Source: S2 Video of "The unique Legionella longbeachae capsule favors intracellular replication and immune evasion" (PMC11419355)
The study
The authors examine a gene cluster predicted to encode a capsule in the bacterium L. longbeachae, a cause of Legionnaires' disease, and test what it does in infection of human cells, mice and amoebae.

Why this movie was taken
It belongs to a set following activity of the capsule transporter promoter during infection. Human THP-1 cells, differentiated with PMA into adherent macrophage-like cells, were infected for 1 h (10 bacteria per cell) with wild-type L. longbeachae carrying a dual reporter plasmid, then washed. The plasmid gives constitutive mKate2 (yellow here, marks the bacteria whatever the promoter does) and sfGFP under the capsule promoter (not shown in this file; it is in a companion movie). Blue: nuclei (Hoechst). Red: cell membrane (CellMask Deep Red). Single panel, live imaging on an Opera Phenix confocal, 40x, one frame per hour from 2 to 23 h post-infection. No clock or scale bar is visible in the frames supplied.

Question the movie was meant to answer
Where are the mKate2-labelled bacteria relative to the THP-1 cells, and does their signal change in amount or distribution over the infection?

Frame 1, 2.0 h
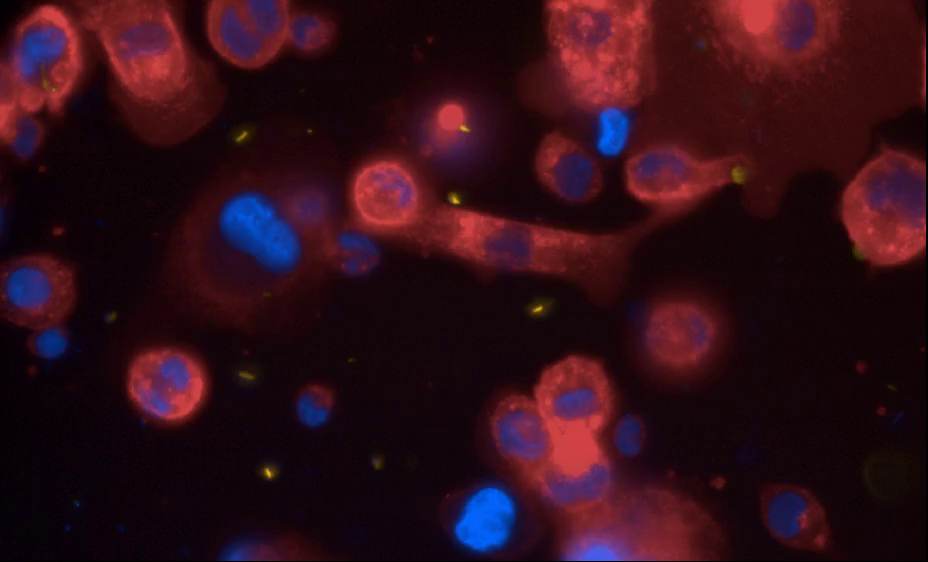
This is an encounter between a macrophage and an intracellular pathogen. Macrophages normally engulf bacteria and deliver them to lysosomes. In other studies, *Legionella* blocks this by injecting effector proteins through its Dot/Icm secretion system, turning the phagosome into a vacuole where it multiplies before leaving the host. A capsule, a polysaccharide coat, could affect uptake or immune recognition, so when its transporter is expressed matters. Constitutive mKate2 shows where the bacteria are and roughly how many there are; it says nothing about the capsule promoter.

At 2 h, an hour or less after washing, infection is at its start. The bacteria are sparse, mostly single short rods, and many lie between THP-1 cells, probably stuck to the substrate after the wash. A few touch or overlap hosts, including one at the tip of a cell's extended process and some within the outline of a cell in a cluster, but a single projection cannot separate attached from internalised bacteria. No host holds a packed bacterial mass, so there is no sign of replication yet. The THP-1 population is mixed: rounded, elongated and broadly spread cells, as PMA differentiation often gives. Several intensely Hoechst-stained nuclei with little CellMask around them probably belong to damaged or dying cells, which this early need not reflect infection.

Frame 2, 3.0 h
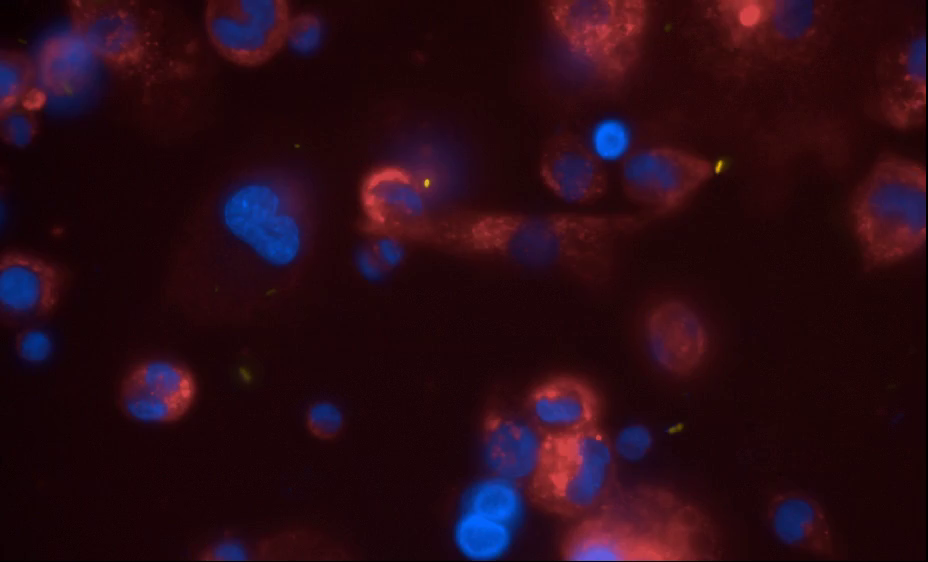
Infection is still before visible replication: no THP-1 cell contains a packed mass of bacteria, and the mKate2 rods remain single or nearly so. Fewer rods now lie between cells. Only one of the conspicuous ones, near a rounded cell, seems to have kept its place, so my suggestion that they were stuck to the substrate fits poorly for most. They may have drifted away, left the focal plane or been taken up, but no matching rise inside cells supports uptake. Swimming is unlikely, because the sequenced *L. longbeachae* genomes encode no flagella [PMC2824747]. A bacterium remains at the tip of one macrophage's process, which has apparently shortened, suggesting that it is attached to the host. Another lies beside a rounded cell whose CellMask now forms a crescent around a displaced nucleus.

CellMask is dimmer and more granular in nearly every cell, with or without bacteria nearby, so the change is not a response to infection. Endocytosis probably carries labelled plasma membrane into vesicles, a routine macrophage activity, although bleaching or loss of dye could produce much of so general a dimming.

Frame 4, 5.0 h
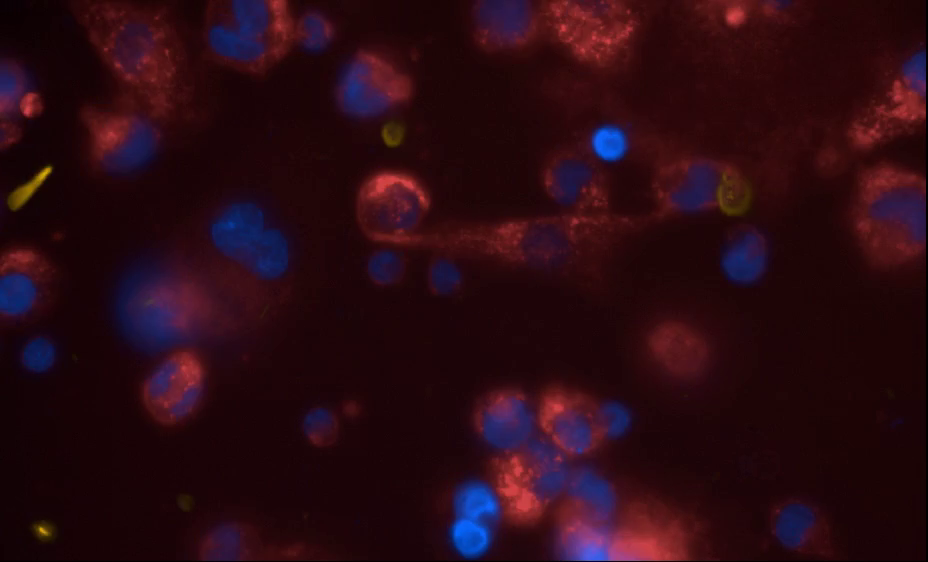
Infection is still in its early, low-burden phase: no THP-1 cell holds a clear bacterial mass, so replication is not yet visible. The bacterium at one macrophage's process tip supports my attachment reading, because its mKate2 signal stays at that margin while the host's nucleus advances toward it and the tapered process is lost. It blurs at 4 h and is a wide ring by 5 h. That is probably defocus as it rises over the host, not a vacuole full of progeny, and uptake remains unproven. Free bacteria keep changing position, and a faint rod persists over the thinly spread cell with the bilobed nucleus.

A bright mKate2 wedge, about as long as a host nucleus, appears between cells only at 5 h. Such abrupt arrival argues against local growth; it may be a tilted filament, a drifting aggregate or a bacterium that moved during exposure. The macrophages remain active, with several crawling or drifting and the cluster rearranging.

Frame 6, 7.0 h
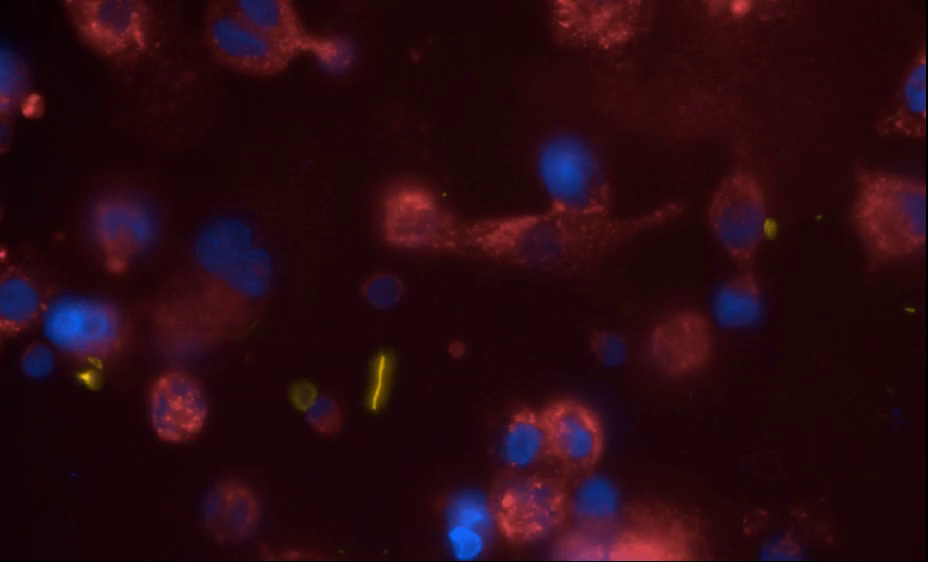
Infection is still in its low-burden phase, with no THP-1 cell holding a packed bacterial mass. The most conspicuous bacteria are extracellular filaments: sharply focused, unbroken mKate2 rods about as long as a host nucleus lie between cells at 6 h and 7 h. They favour a filament for the 5 h wedge. *Legionella* filaments form when growth outpaces septation, but these may have come with the inoculum, and their changing positions argue against growth in place.

Bacteria now keep company with three hosts. The faint rod over the thinly spread macrophage keeps its place relative to the bilobed nucleus, although one plane cannot prove it is inside. At the process-tip host, mKate2 fades to a faint haze at 6 h and is compact again at the same outer margin at 7 h. A bacterium still attached but briefly out of focus fits, though replacement by another is not excluded. From 6 h a small curved mKate2 body also sits at the margin of a raised, out-of-focus cell with paired nuclei; a brighter one beside it at 7 h has no counterpart at 6 h.

The macrophages keep remodelling; at 7 h one with two nuclear profiles reaches a small neighbour through a short bridge.

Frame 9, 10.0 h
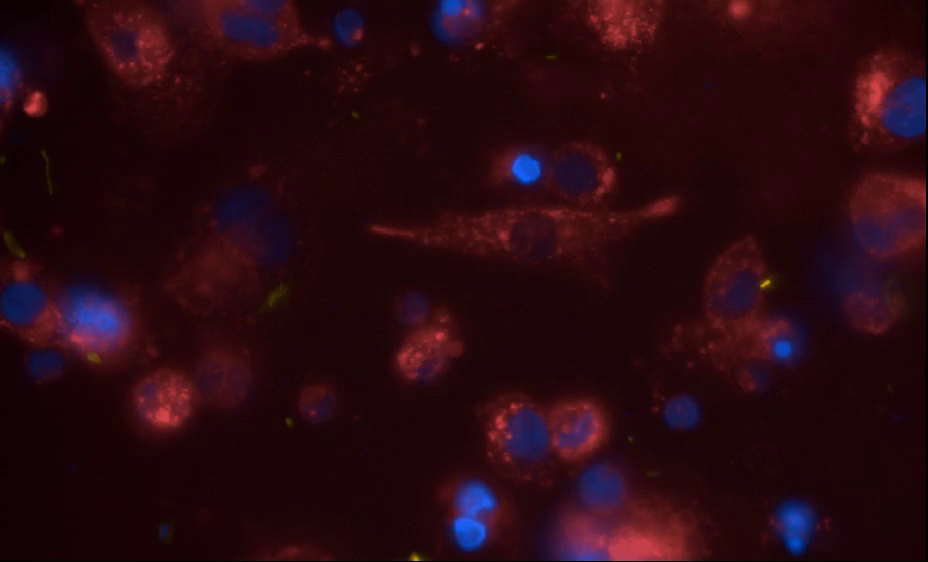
Still no THP-1 cell holds a packed bacterial mass, but the thinly spread macrophage with the bilobed nucleus now offers the first candidate for growth: its faint mKate2 rod keeps its place relative to the nucleus and by 10 h looks like a larger, irregular patch. One or two divisions could do this, as could better focus or newly arrived bacteria. The host is changing too. From 8 to 10 h its nucleus dims and blurs while the spindle macrophage stays sharp, and its CellMask signal gathers into a mass beside the nucleus, so the cell is probably retracting and lifting locally.

At the process-tip host, mKate2 stays at the outer margin from 7 h and shifts with the cell as it moves, coming in and out of focus, which supports attachment, though not uptake. The bacterium at the margin of the raised cell with paired nuclei also stays, without enlarging. The long extracellular filament turns and shifts by 8 h, then is lost, so it was loose.

The spindle macrophage parts from its rounded neighbour by 9 h, exposing a tapered tail. Compact, intensely Hoechst-stained nuclei are now sharp, one amid CellMask fragments beside the process-tip host. They suggest chromatin condensation in dying cells, although refocusing contributes, and no bacterial load accompanies them.

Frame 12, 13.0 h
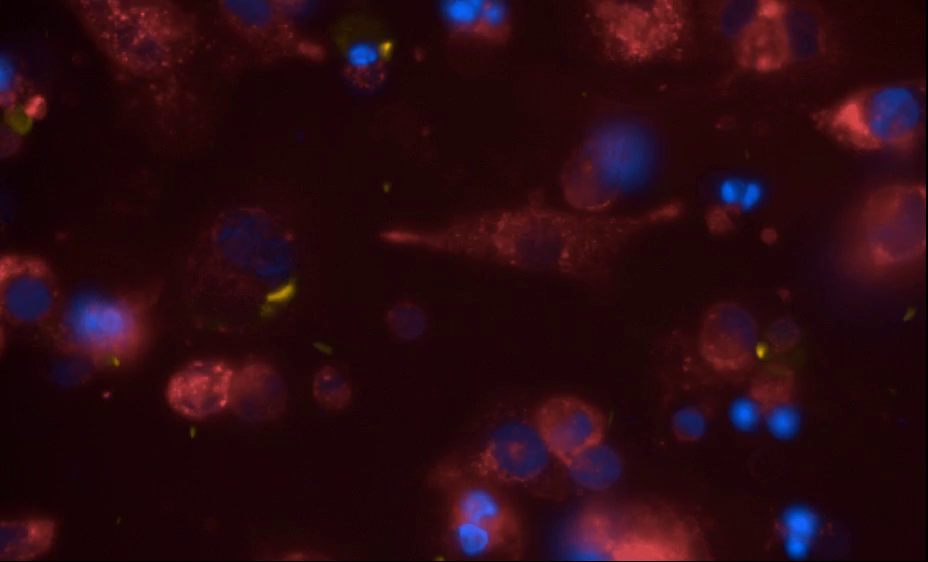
The first convincing sign of replication is at the macrophage with the bilobed nucleus, where the faint mKate2 patch beside the nucleus brightens at each hour and by 13 h forms a thick, curved body with dimmer rods beside it. Because it keeps its place in the host while gaining signal in steps, already at 11 and 12 h when the nucleus is still blurred, local growth fits better than drifting arrivals or refocusing. It is probably a vacuole-bound microcolony, although internalisation remains unproven. It is still a modest load, so growth is slow or started late. The host itself changes between 12 and 13 h: its CellMask signal falls by about half to a thin granular outline, and its nucleus comes into focus with patchy chromatin. The cell has probably settled or collapsed, perhaps an early sign of damage.

The process-tip host rounds up from its pointed shape and its bacterium moves with it, staying single and marginal until 13 h, when it looks more compact. The bacterium on the raised cell with paired nuclei is likewise unchanged. Both support attachment without growth.

Elsewhere, mKate2 appears abruptly beside a cell with a condensed nucleus and beside CellMask-rich debris, which suggests arrival or refocusing. Paired condensed nuclei appear at 11 h near the spindle macrophage, probably from a dying cell that drifted in, without a visible bacterial load.

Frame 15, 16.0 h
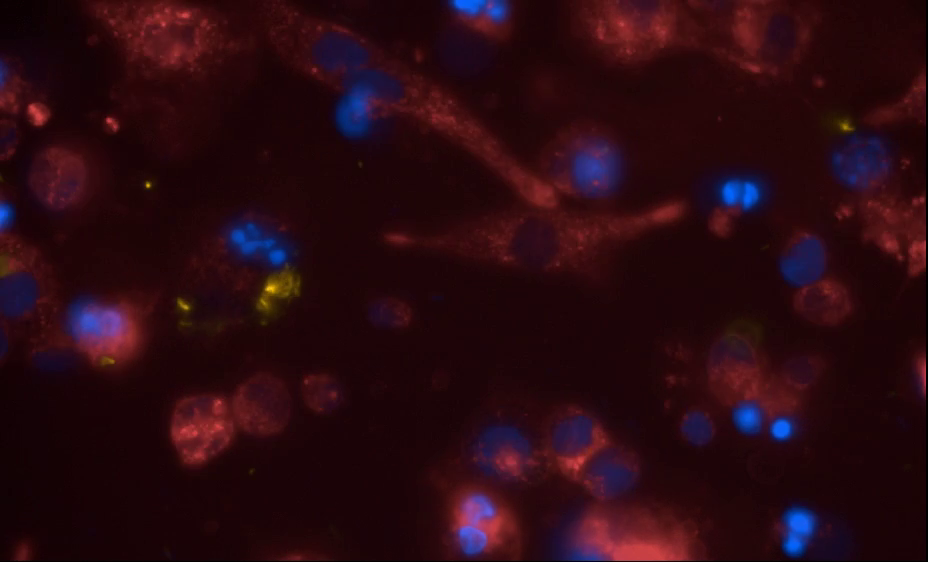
The macrophage with the bilobed nucleus now appears to be dying while its bacteria multiply. Between 13 and 14 h its chromatin collapses into several bright Hoechst lumps that persist to 16 h; neighbouring nuclei do not change together, so condensation and fragmentation, as in apoptosis, fit better than refocusing. The mKate2 gain came first, so infection probably drives the death, although bacteria-free cells here also have condensed nuclei. In mouse macrophages, flagellin-deficient *L. pneumophila* kills with little early caspase-3/7 activity [PMC5311068], so nuclear shape alone cannot name the death programme.

The microcolony stays beside the nucleus but loosens by 15 h from a smooth, thick body into a larger, ragged clump with separate rods; its mKate2 signal roughly doubles from 13 to 16 h. A second mKate2 patch brightens across the cell from 14 h. Continued growth with vacuole breakdown and spread through the host is a good guess, but neither membrane is resolved and no outright lysis is visible.

Infection remains uneven. The marginal bacterium of the raised cell with paired nuclei does not enlarge. At the process-tip host, mKate2 spreads into a wide faint ring over the cell, probably by defocus, so growth there cannot be judged. Free bacteria come and go. A macrophage without obvious mKate2 extends a long process to the rounded cell beside the spindle macrophage, so healthy motility continues.

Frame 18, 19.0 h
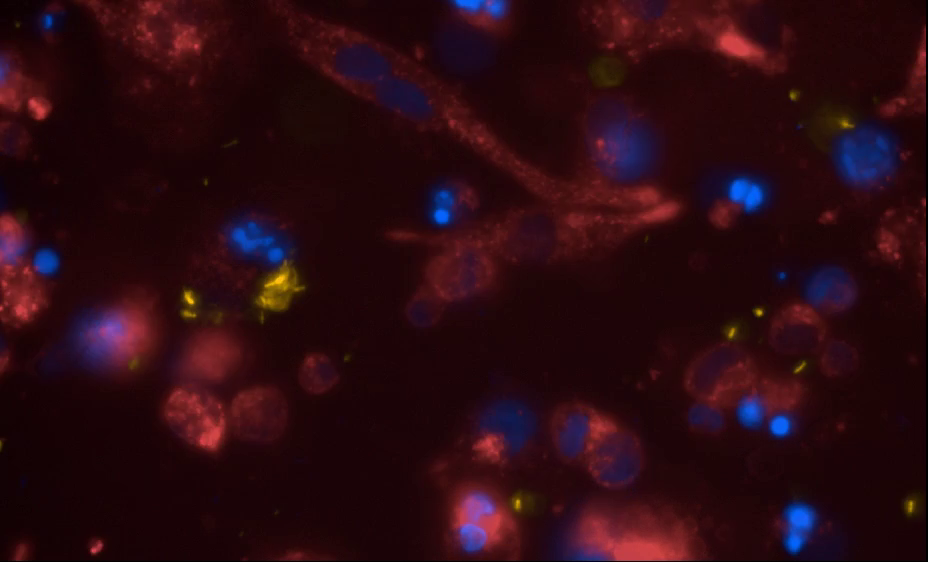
The dying macrophage with the fragmented nucleus still holds its bacteria, which keep multiplying, and is not visibly lysing. Its chromatin lumps barely change, while the mKate2 signal of the main clump rises by about half from 16 to 19 h, and by 18 to 19 h it is a brighter bundle of rods with some projecting from its edge. The patch across the cell gains more steeply and resolves into a few distinct bright rods. The proportional rise in the main clump is slower than from 13 to 16 h, but not the amount added. Rods settling into focus would also brighten the signal, yet the area grows too, so the host remnant probably still provides nutrients.

The broader change is among loose bacteria: from 17 h more rods and discs appear between cells, several near the cluster by 19 h, and most change place hourly. The round, faint discs are probably defocused bacteria above the plane, not vacuoles. *Legionella* grows poorly in cell-culture medium, so release from hosts outside this field is a plausible source; this clump does not shrink.

At the raised cell with paired nuclei, the marginal bacterium resolves into two spots at 18 h, then blurs as the host shifts, so division is uncertain. The process-tip host, hazy at 17 h, has a single sharp rod at its margin at 18 and 19 h. Meanwhile the long macrophage process advances along the spindle cell.

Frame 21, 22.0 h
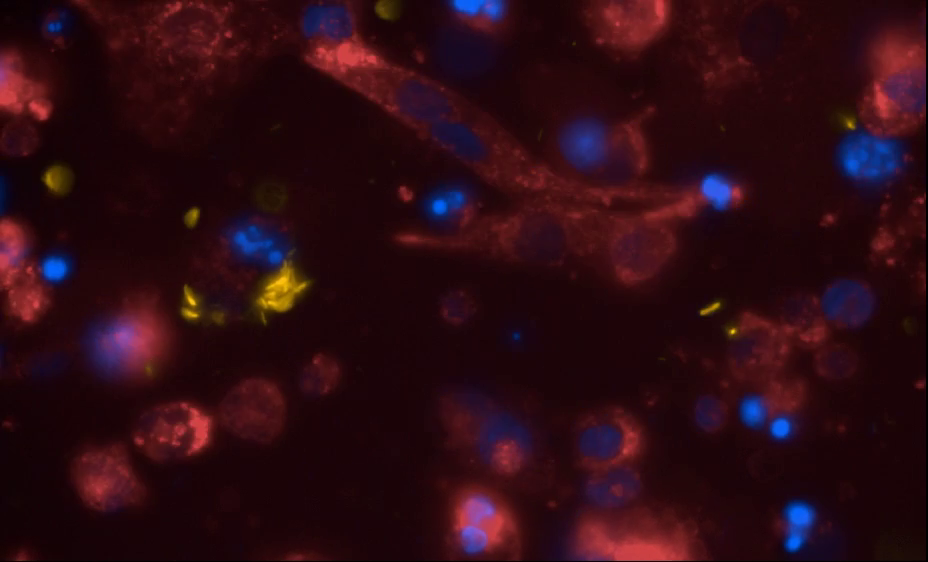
The bacteria in the dying macrophage stay concentrated there and are still increasing. From 19 to 22 h, the main clump's mKate2 signal rises by about half and the clump broadens, with more rods projecting from its edge, while the smaller patch also brightens and keeps distinct, somewhat longer-looking rods. The fragmented chromatin stays equally sharp, so focus alone is a poor explanation; growth fits best, although more mKate2 per bacterium could contribute. Rods and chromatin hold their places while neighbouring cells crawl or drift past, so the host remnant probably still confines the bacteria; no burst is visible. Growth long after the nucleus fragmented suggests that the remnant still feeds them.

Loose bacteria show no steady build-up. Bright wedges, discs and filaments appear and vanish hourly, and a long rod beside the cluster at 22 h is probably another passing filament. The process-tip host's marginal bacterium still shows no clear growth, and the one on the raised cell with paired nuclei shifts with its host without enlarging.

The long macrophage process meets a condensed nucleus at its tip at 21 h; by 22 h a condensed nucleus lies at the tips of both this process and the spindle cell, and the nearby pair is no longer separate. Macrophages do clear apoptotic cells, but only contact is visible here, not engulfment.

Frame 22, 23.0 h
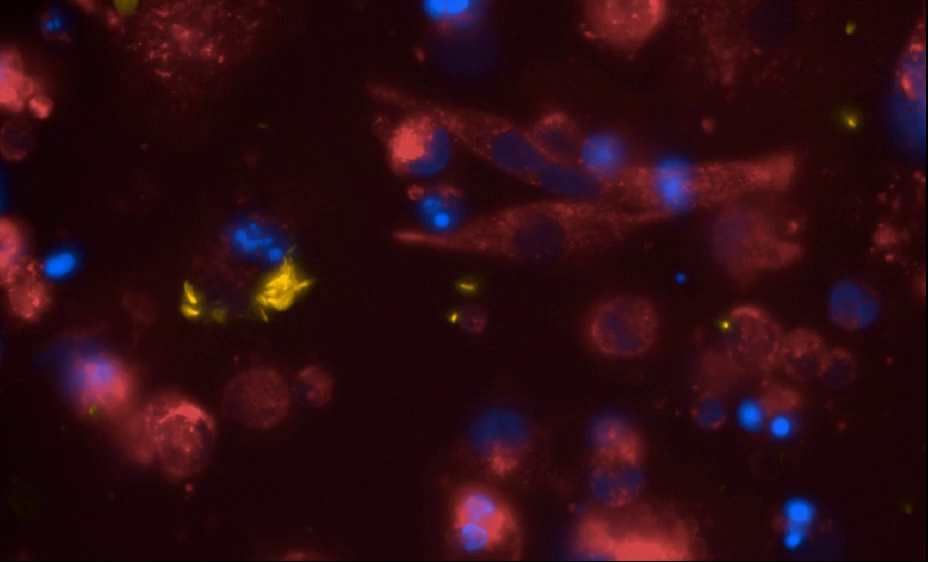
The replicating bacteria are still accumulating at 23 h, with no plateau: in the dying macrophage, the main clump's mKate2 rises by about a tenth in this last hour and the smaller patch brightens too, while the fragmented chromatin is nearly unchanged and no burst is visible. The fractional rise is slower than early in the infection, but the host remnant evidently still permits growth, or at least continued mKate2 production. In this field, convincing bacterial accumulation has stayed limited to that one host.

The long macrophage, without obvious mKate2, makes the largest move. Its two nuclear profiles shift forward together, its rear leaves its earlier position, and a broad front extends past the condensed nucleus. This fits crawling, with rear detachment allowing a rapid advance. The condensed nucleus now overlaps the cell body out of focus, so it may ride on top; engulfment remains unproven.

Loose bacteria keep turning over: the long rod beside the cluster is gone, and others appear beside a small rounded cell. One mKate2 spot stays put while the neighbouring macrophage and large nucleus shift away, suggesting substrate adhesion, whereas another remains at a cluster cell's margin.

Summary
*Legionella* infects macrophages and, in other work, uses Dot/Icm effectors to turn the phagosome into a vacuole where it multiplies. Here, infection starts sparse: at 2 h, mKate2-labelled bacteria are mostly single rods between or touching THP-1 cells. Until about 10 h, loose bacteria and occasional filaments come and go. Two hosts carry a bacterium at their margin for many hours, one from 2 h and one from 6 h, without clear growth.

Productive infection becomes convincing in one thinly spread macrophage. A faint rod held beside its bilobed nucleus enlarges by 10 h and forms a thick body by 13 h, probably a vacuole-bound microcolony. The host's CellMask signal falls by about half between 12 and 13 h and its chromatin breaks into lumps by 14 h, suggesting apoptosis-like death, while the microcolony loosens into a ragged clump and a second patch brightens across the cell. The bacteria keep accumulating to 23 h: the proportional rise slows, but there is no plateau and no visible burst. Meanwhile, macrophages without obvious mKate2 keep crawling.

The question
The movie answers partly. Bacteria are mainly between cells or at their margins early (2 and 5 h). Later, most of the mKate2 signal is concentrated at one macrophage, in one patch at 13 h and two from 14 h, much enlarged at 19 h and still rising at 23 h. So the signal increases and becomes clustered, but locally: most THP-1 cells never show clear bacterial accumulation, and loose bacteria fluctuate without a sustained rise. Growth in place is the best explanation for the patches, although focus changes add some brightness. One plane and faint CellMask around this host cannot prove the bacteria are inside. One field cannot give an infection rate, and mKate2 says nothing about capsule promoter activity.

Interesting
1. Bacterial gain precedes chromatin fragmentation (10 to 14 h), yet most of the final signal accumulates afterwards. Infection may trigger a death programme whose remnant still feeds the bacteria. The order is fairly clear; causation is uncertain, since condensed nuclei also occur without bacteria, and in mouse macrophages flagellin-deficient *L. pneumophila* kills with little early caspase-3/7 activity [PMC5311068]. Caspase-3/7 and membrane-integrity reporters, uninfected controls and caspase inhibitors would test it.

2. The clump loosens and a second patch appears, yet both stay at the dead-looking host through 23 h. The vacuole may rupture before the plasma membrane, or two vacuoles may have grown separately. Confidence is low to moderate. Z-stacks with galectin-3 (vacuole damage) and an impermeant dye (plasma membrane) would separate these.

3. Filaments lie between cells at 6 to 8 h, and long rods recur late. They may reflect delayed septation, perhaps affecting uptake, or come with the inoculum; a long filament is already present at 2 h in the companion control-plasmid movie, which favours the inoculum. I am confident of the long shapes, less so of their origin. Inoculum imaging, septum staining and tracking at minute intervals would help.

